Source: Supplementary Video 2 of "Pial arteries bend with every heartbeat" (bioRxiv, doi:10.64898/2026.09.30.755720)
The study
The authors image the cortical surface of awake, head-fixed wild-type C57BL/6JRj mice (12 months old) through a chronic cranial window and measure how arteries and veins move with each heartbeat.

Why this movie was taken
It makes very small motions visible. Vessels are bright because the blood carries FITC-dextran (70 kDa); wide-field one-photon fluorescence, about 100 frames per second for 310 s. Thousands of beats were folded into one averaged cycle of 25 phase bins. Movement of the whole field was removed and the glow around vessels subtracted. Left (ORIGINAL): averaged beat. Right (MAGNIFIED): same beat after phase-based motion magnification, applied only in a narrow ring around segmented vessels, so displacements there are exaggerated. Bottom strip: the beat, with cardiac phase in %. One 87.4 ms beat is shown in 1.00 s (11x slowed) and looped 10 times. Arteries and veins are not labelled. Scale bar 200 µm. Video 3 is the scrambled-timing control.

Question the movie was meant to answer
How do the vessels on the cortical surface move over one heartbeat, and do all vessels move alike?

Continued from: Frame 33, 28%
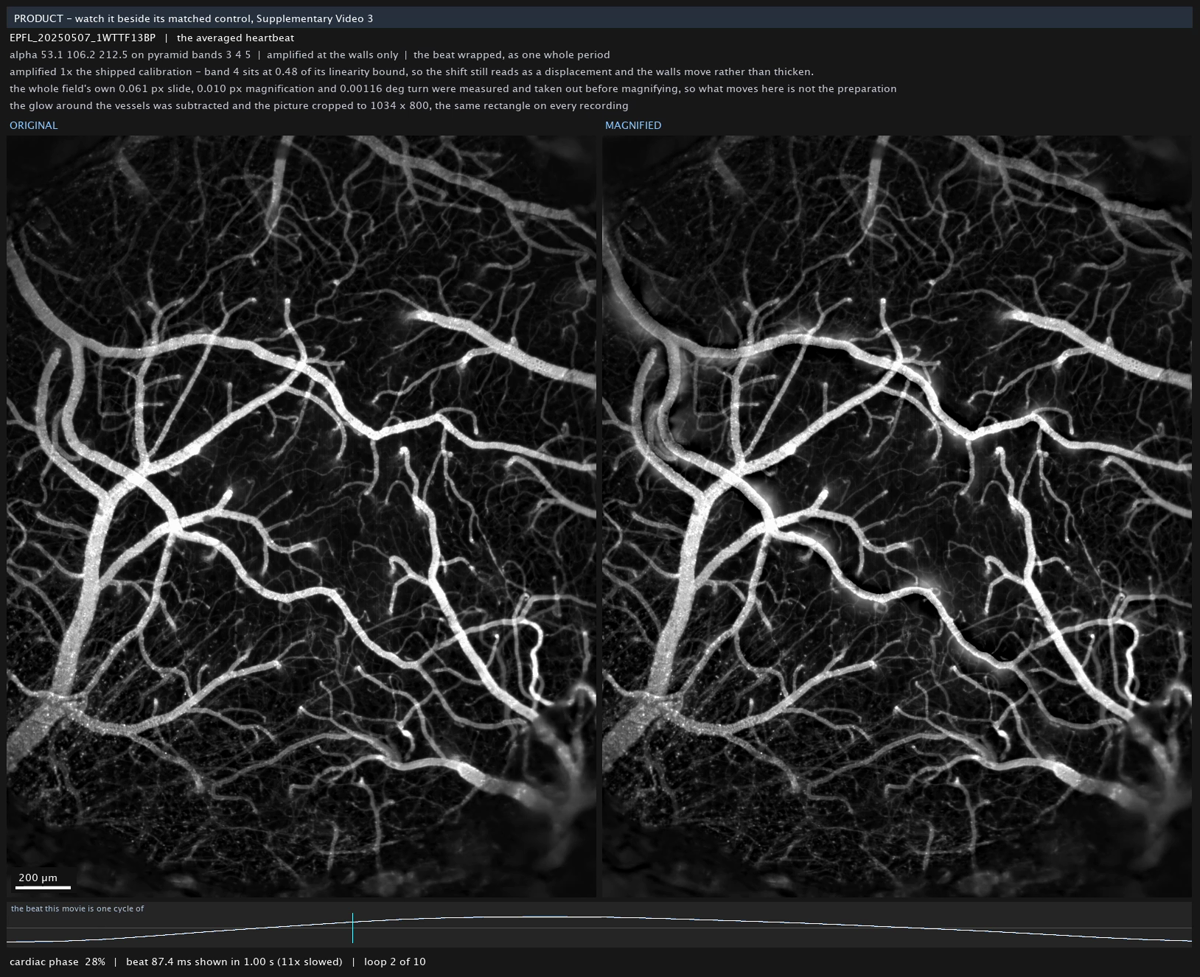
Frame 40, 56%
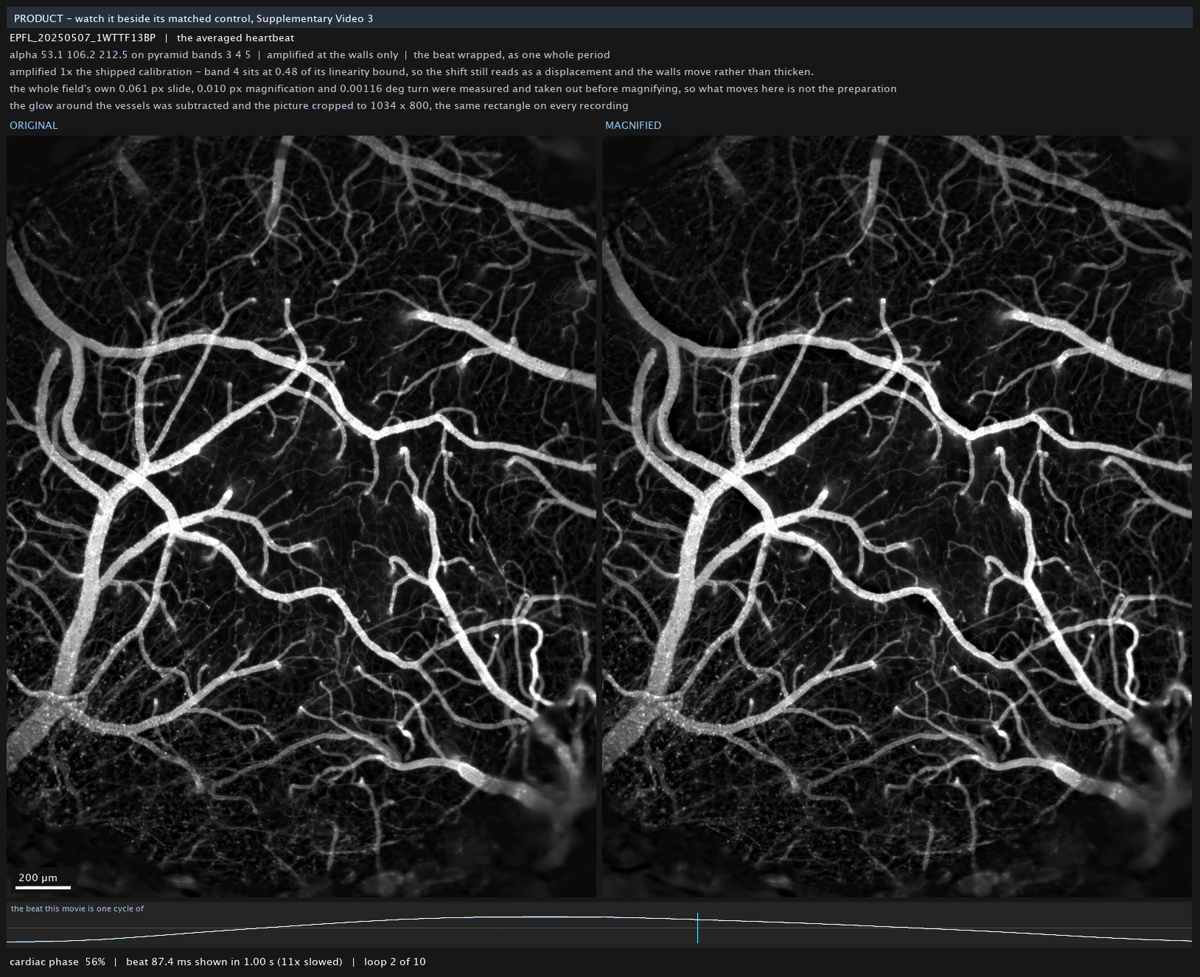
The winding vessels reach the end of their outward bow and then settle back as the load on their walls probably eases. In the magnified panel their flanks hold through 32-36%, weaken by 44-48% and are faint by 56%. This replays the same averaged beat, so it adds no evidence of repetition, but it does show that the broad parent relaxes along with the two long vessels, as one connected elastic tree would. The ghost bands at the bend beside the paired vessels also clear by about 48%, so that bend is following the same recoil.

The slow return still fits diastolic runoff. The true upstroke may be even steeper, because each exposure of up to 10 ms blurs roughly a tenth of the beat.

The broad converging trunk shows no answering squeeze or shift. In a closed skull, arterial expansion must be offset by displaced CSF or venous blood; if this trunk is venous, any compression here is too small to see.

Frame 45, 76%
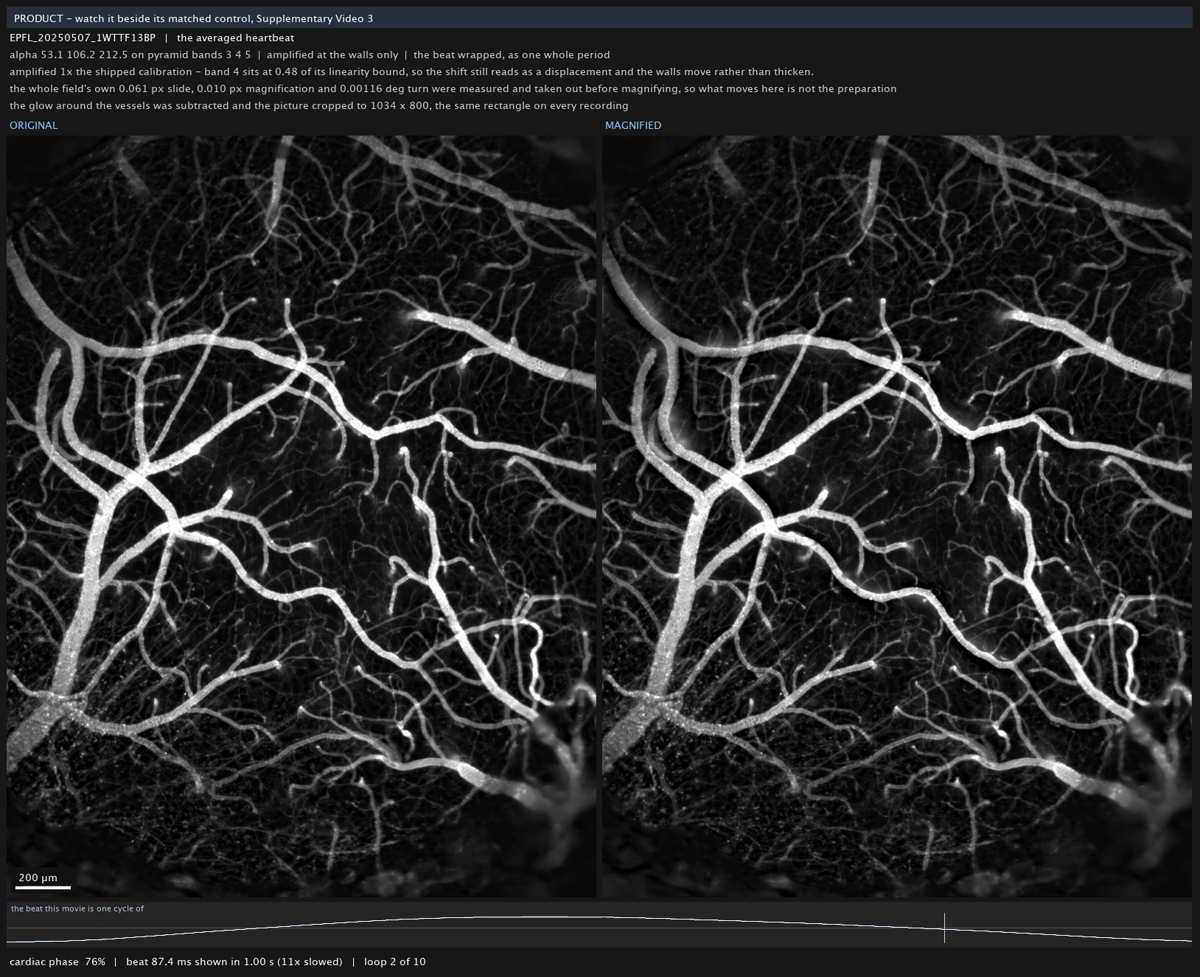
The winding vessels recoil through their average position and their bends grow shallower, as expected if falling pressure lets stretched elastic walls shorten between tethered points. In the magnified panel, flanks along the two long vessels are nearly absent at 60-64%, return reversed by 68-72% and are clear by 76%, with the outer side dark. The broad parent now brightens on the inside of its curve, so it recoils with its branches. This remains the same averaged beat replayed.

The parent and the bend beside the paired vessels still carry a dark inner flank at 56%. This is not late recoil: the share of their outward shift that remains there, about a fifth to a third, is no larger than at downstream bends, which keep roughly a third to a half. Their flanks look stronger because their excursion is larger, perhaps from looser tethering or greater calibre. The parent passes its midpoint slightly before the far bends, the order a travelling pressure wave would give. The trunk and its straight tributary show no matching swing, so wall loading along one vessel tree explains the pattern better than shared tissue motion.

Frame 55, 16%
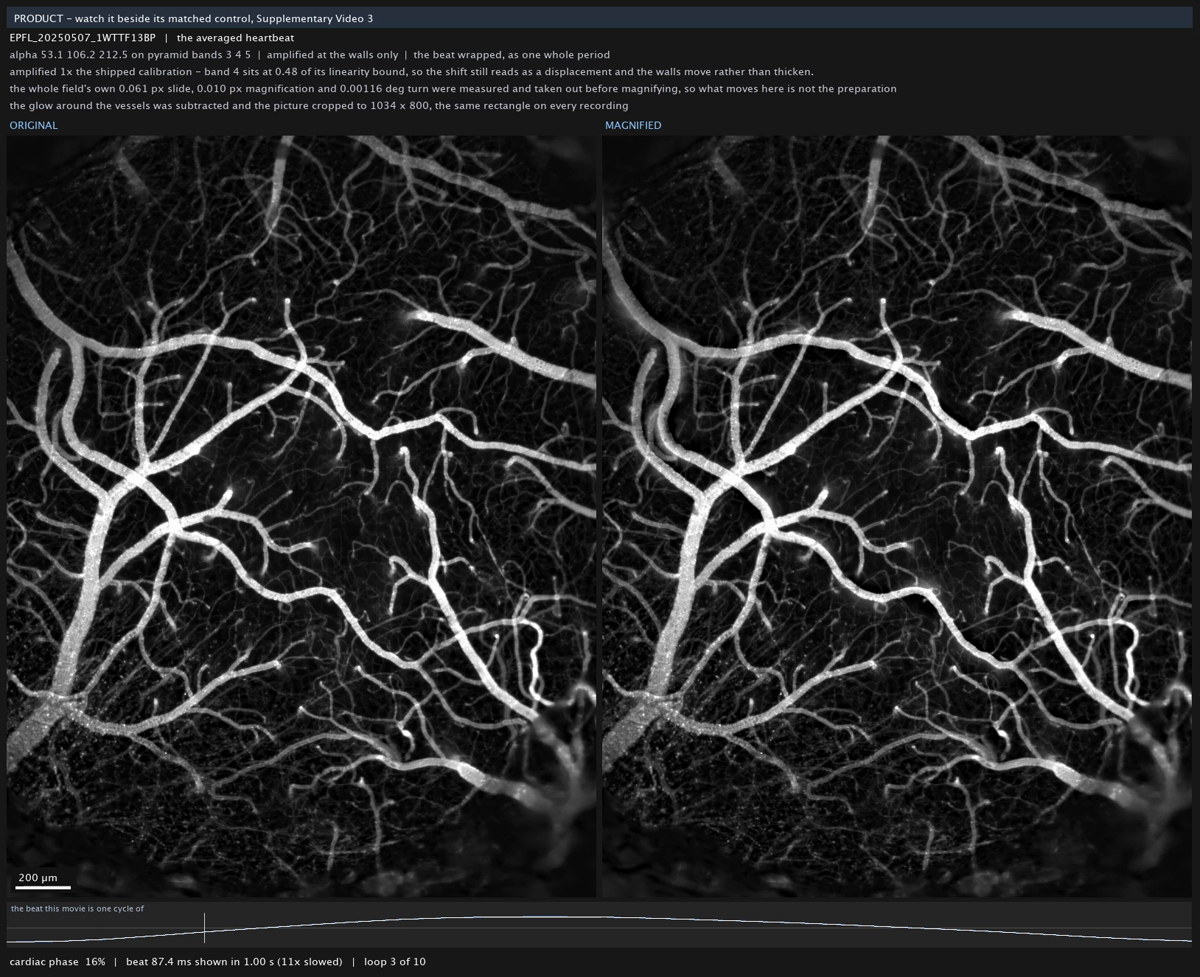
The winding vessels finish their elastic recoil and are then reloaded by the next pulse. In the magnified panel their inward flanks deepen through 84-88%, are strongest near 96%, collapse between 4% and 8%, and reappear on the opposite sides by 16%. The same averaged beat is being replayed, so this is not independent repetition.

What is useful is the parent's timing. At 16% the broad parent and the bend beside the paired vessels already have dark inner flanks. The parent has covered more than half of its outward shift, while bends downstream have mostly covered 40-50%. The parent therefore leads slightly as well as swinging further, as a pressure wave entering from upstream would predict. Along the tree the delay is only about 1-2 ms per millimetre, and line-by-line camera readout could contribute to so small a lag.

The converging trunk and its straight tributary remain quiet even at the strongest recoil, so the coupling from a moving vessel to one it crosses appears weak.

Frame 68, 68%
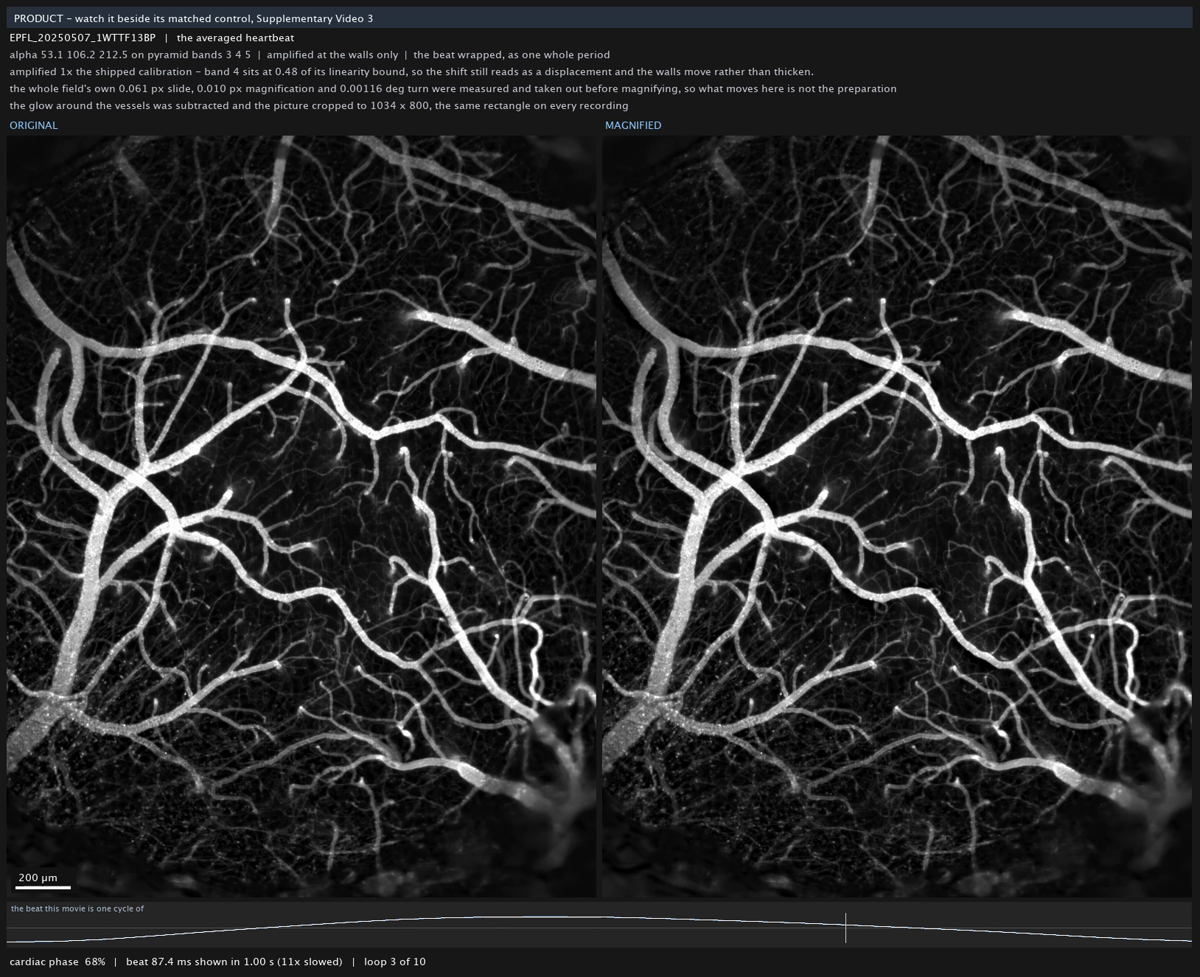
The winding vessels complete the loaded half of the beat and start to recoil, in the same averaged beat as before. In the magnified panel their outward bow is strongest around 24-32%, is still clear at 40%, fades by 52-60%, and gives way to faint reversed flanks by 68%.

Curvature alone could make a vessel sway, since straight vessels have no bend to deepen, and several quiet vessels are fairly straight. The close partner of the paired bend is a useful comparison, because it curves alongside. Ghost bands obscure its facing side at 24-40% in the magnified panel. In the original panel its facing edge shifts away from the bulging bend by roughly half a micrometre, and its far edge by less. The partner is therefore probably nudged aside and slightly flattened by its neighbour, as a soft-walled vein could be, although leftover glow from the moving bend might exaggerate this.

The stretch leading up to the junction past the crossing gains a one-sided halo at 24-32%, but the swing falls almost to nothing just beyond that junction. It therefore seems to act as a near-still node between swinging stretches.

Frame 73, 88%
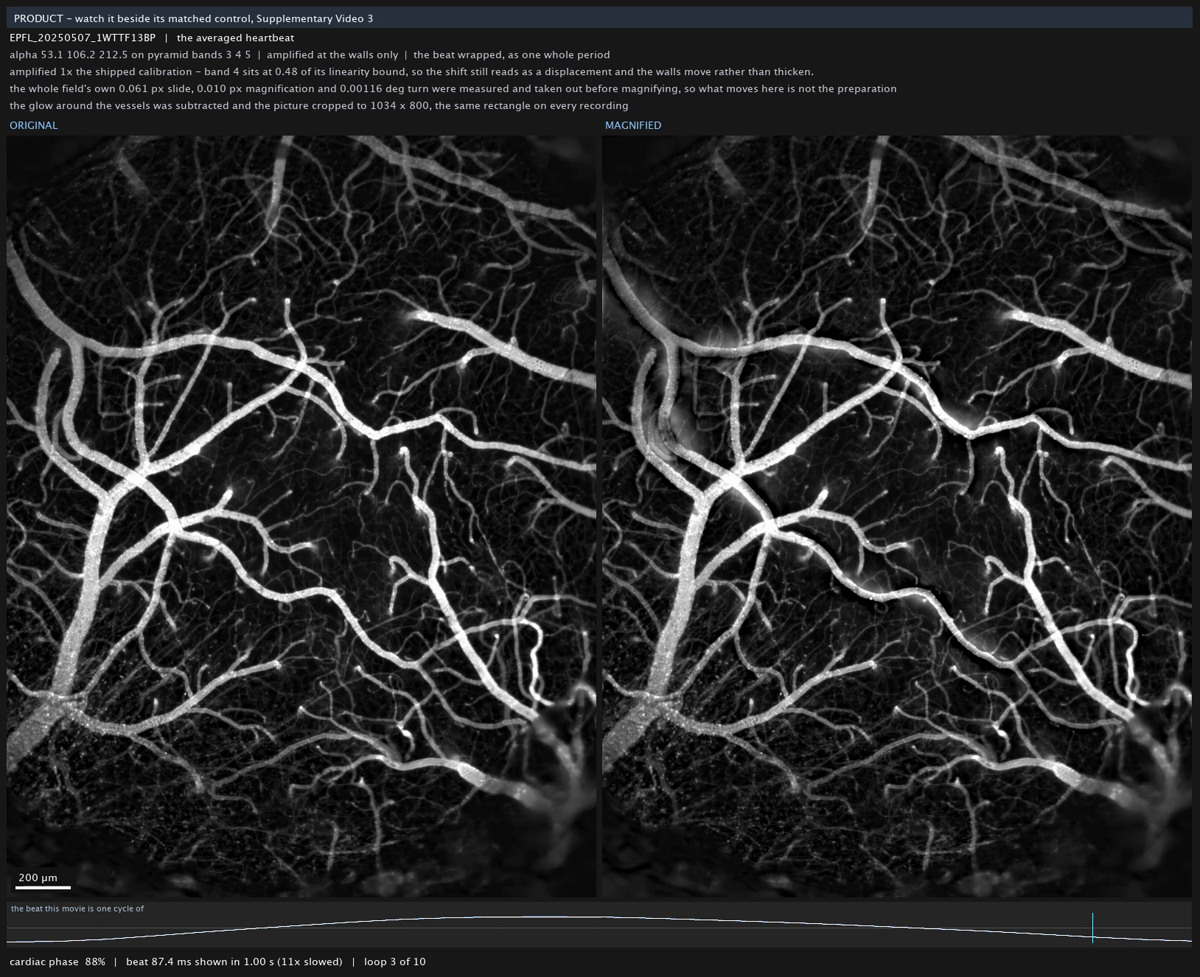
The winding vessels continue their recoil at a nearly steady rate, probably as diastolic runoff lowers pressure and the elastic walls shorten. In the magnified panel their inward flanks are faint at 68-72%, clear by 76%, strong at 80% and deeper still by 88%. The lack of slowing suits a wall load that drains slowly compared with one short mouse beat. This is the same averaged beat, so it adds no repetition.

The short, gently curved stretch that crosses the trunk's tributary is darkened along its outer side by 80-88%, so it also moves inward. It moves in the opposite direction to the strong bend just upstream, and a near-still point separates them. The upstream bend therefore does not simply drag it along; the vessel flexes like a beam, with neighbouring stretches swinging opposite ways about nodes. By contrast, the upper long vessel shows much weaker flanks beyond its last sharp bends, where it runs nearly straight. Curvature and local anchoring therefore seem to set how far each segment moves within one tree, while the tributary at the crossing stays quiet.

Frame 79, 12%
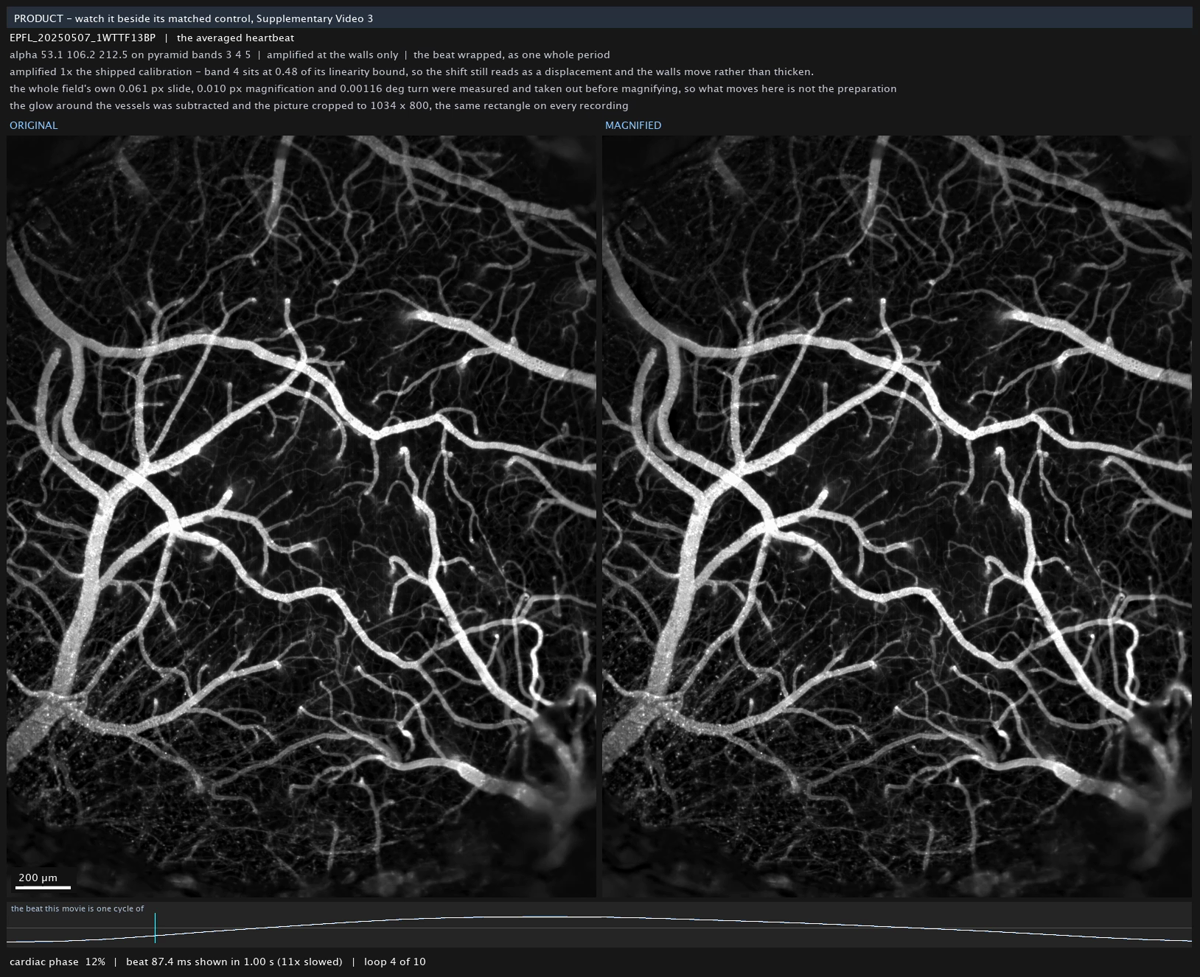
The winding vessels finish their recoil, then the next pulse reloads them and drives them back to their average position in about 10 ms. Their inward flanks still grow from 88% to 96%, then ease at 0-4%, are faint by 8% and nearly gone at 12%. Elastic shortening thus continues almost until the new pulse arrives, leaving little pause at the inward extreme.

In this averaged beat, the vessels make one swing out and one back, without a visible second bounce during recoil. A dicrotic wave, seen in some arterial pulses, may be damped here or blurred by the exposure.

Sideways motion would probably move CSF from one flank to the other. It need not pump fluid along the vessel: in so narrow and viscous a space, a swing that returns along the same path gives little net transport, even if it goes out faster than it comes back. No CSF is labelled to test this. The converging trunk remains quiet through the reversal.

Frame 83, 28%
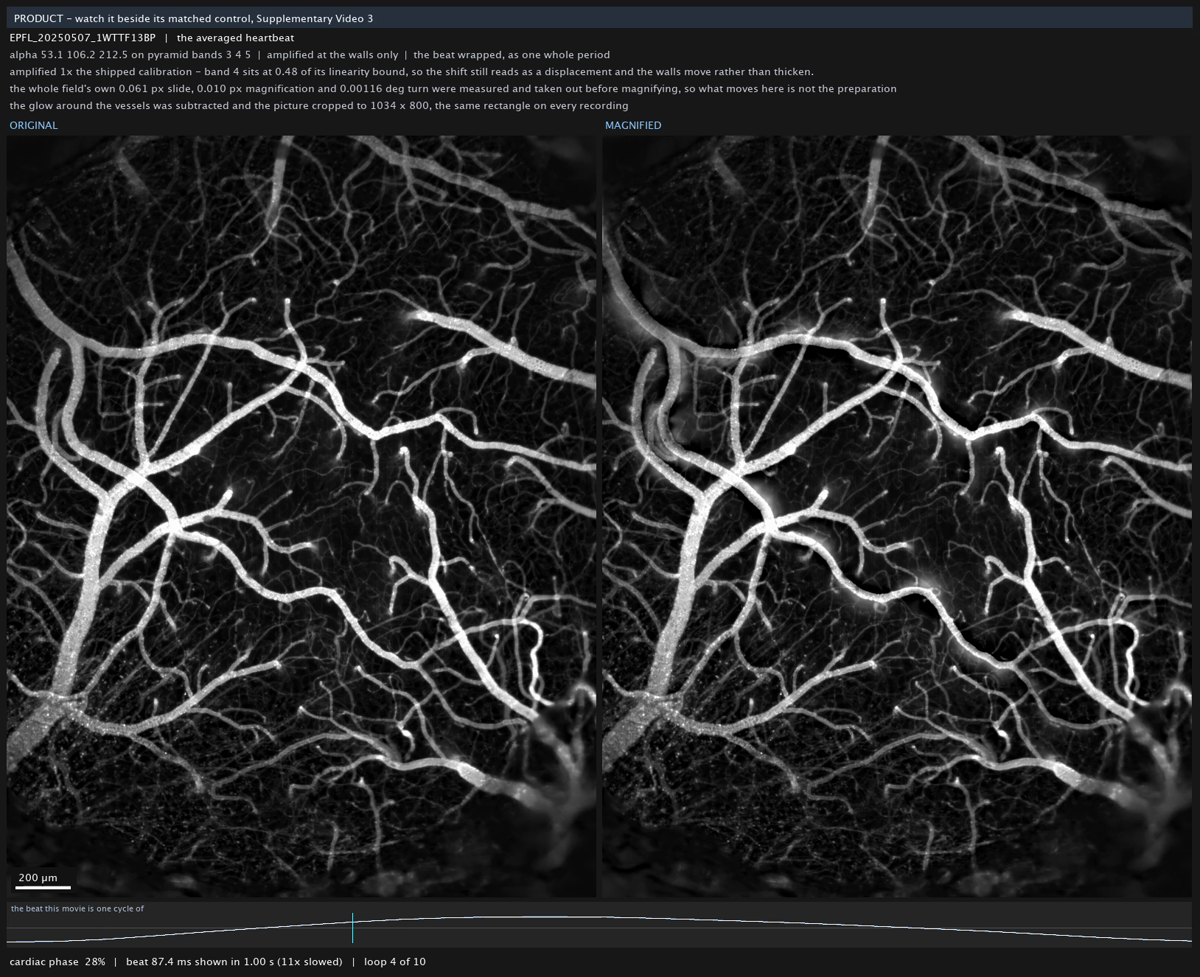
The winding vessels bow outward again as the pulse loads them, with flanks faint at 16%, clear by 20% and nearly steady by 24-28%. This is the same averaged beat, so what it adds is anatomy rather than repetition.

The junction just past the tributary crossing is probably both a second crossing and a branch point. Two of its arms form one quiet vessel that runs back into the converging trunk; it probably passes the moving vessel without joining, because a direct artery-to-vein junction of that size would be unusual. A thinner arm, between the trunk and the lower long vessel, sways weakly with alternating sides, so it is probably a side branch of the moving tree. The moving vessel carries a bright outer and a dark inner flank up to the junction and much less just beyond it. Overlapping vessels thus move separately, which again argues against shared tissue motion and suggests weak mechanical coupling where they cross.

The broad vessel along the far upper edge gains flanks that alternate along its length too, so a second tree probably pulsates.

